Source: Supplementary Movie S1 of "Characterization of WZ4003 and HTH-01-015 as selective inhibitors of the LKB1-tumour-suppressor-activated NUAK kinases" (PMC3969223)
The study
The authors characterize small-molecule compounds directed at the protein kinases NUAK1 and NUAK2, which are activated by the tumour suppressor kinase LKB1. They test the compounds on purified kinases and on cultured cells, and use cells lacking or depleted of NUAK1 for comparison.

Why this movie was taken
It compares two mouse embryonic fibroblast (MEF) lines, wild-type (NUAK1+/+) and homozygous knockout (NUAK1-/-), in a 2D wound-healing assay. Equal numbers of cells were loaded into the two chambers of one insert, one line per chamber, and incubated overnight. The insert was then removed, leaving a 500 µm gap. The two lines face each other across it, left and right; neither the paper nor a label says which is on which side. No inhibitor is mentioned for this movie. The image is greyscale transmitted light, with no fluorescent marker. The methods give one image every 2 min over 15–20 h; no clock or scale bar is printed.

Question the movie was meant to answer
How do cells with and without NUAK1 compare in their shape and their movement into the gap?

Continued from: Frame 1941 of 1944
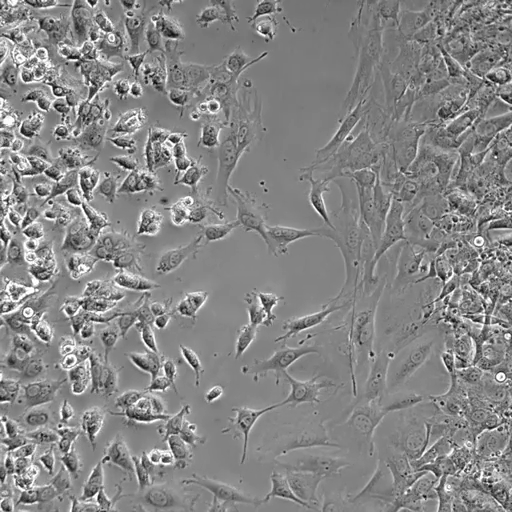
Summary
When the insert came out, both fibroblast lines gained free space and crawled inward by protruding, gripping, contracting and releasing their rears. Actin, integrins and myosin II are the presumed machinery; none was labelled. With no clock, and if all 1944 frames span the stated 15–20 h, frame 801 is about 6–8 h and frame 1253 about 10–13 h.

By frame 437 (3–4.5 h), single left-hand cells were breaking away. By frame 801 they were small, many-armed escapees that repolarized often, touched, parted and sometimes turned back. Right-hand cells stayed large, flat and mostly cohesive, spreading thin lamellae, but two border cells detached early, one before frame 209. The other, the leader, crawled nearly 200 µm and was met in the gap by a chain of left-hand cells (frames 1821 and 1941). The upper gap stayed open.

Taking the starting gap as 500 µm, the left front had advanced about 95 µm by frame 725 and 200 µm by about frame 1450, then gained little more. The right front moved about 60 µm and 115 µm over the same times, then crept on to roughly 140 µm. Late right-hand values are uncertain because left-hand cells lie against that lamella.

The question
The movie answers this largely, but without labels. It shows clearly that the two lines differ in shape and migration style (frames 801, 1253, 1537 and 1941): small, dispersive, restless cells on the left against large, flat, sheet-like cells on the right. The left line also moves faster, both as single escapees and as a front, by roughly one and a half times or more through most of the movie.

It cannot assign genotype by itself. The companion movie's title states that NUAK1-/- fibroblasts migrate slowly and that restoring NUAK1 rescues this. There too the slower side is made of large, flat cells, moving about a quarter as far as the other side, though its sides are also unlabelled. The slower, flatter right side here is therefore more likely the knockout. Other work links NUAK1 to MYPT1 phosphorylation on detachment [PMC4109838], so poor rear release is a possible cause, untested here. Unequal initial attachment (frame 1) and differences between independently derived lines remain confounders.

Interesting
1. A right-hand border cell held a long cable into the gap from around frames 1061–1165 until it was broken or withdrawn by frame 1941, without pulling its body along (frames 1253, 1537). Protrusion and contraction may be uncoupled. I am confident of the event, not the cause. Image paxillin and phospho-myosin light chain, with traction force microscopy, and cut cables by laser.

2. Left-hand cells often collapsed or repolarized after touching each other (around frame 1061), yet others formed chains, including with the right-hand leader (frames 1821 and 1941). This suggests contact inhibition that varies with the partner. Confidence is moderate, because overlaps hide some contacts. Track collisions within and between lines, using differently labelled cells and Rac and RhoA biosensors.

3. Stretched arms and tails sometimes tore. One tail was left as a free thread that shrank to a remnant (between frames 1061 and 1165), and one arm parted from its cell, whose body recoiled at once (shortly before frame 1601). Tearing may thus replace adhesion release. I am fairly confident of these two, but not of how common they are, because crossing arms can look cut when intact (frame 977). Label membrane and integrin, then compare remnant counts after myosin inhibition and after NUAK1 re-expression in knockout cells.

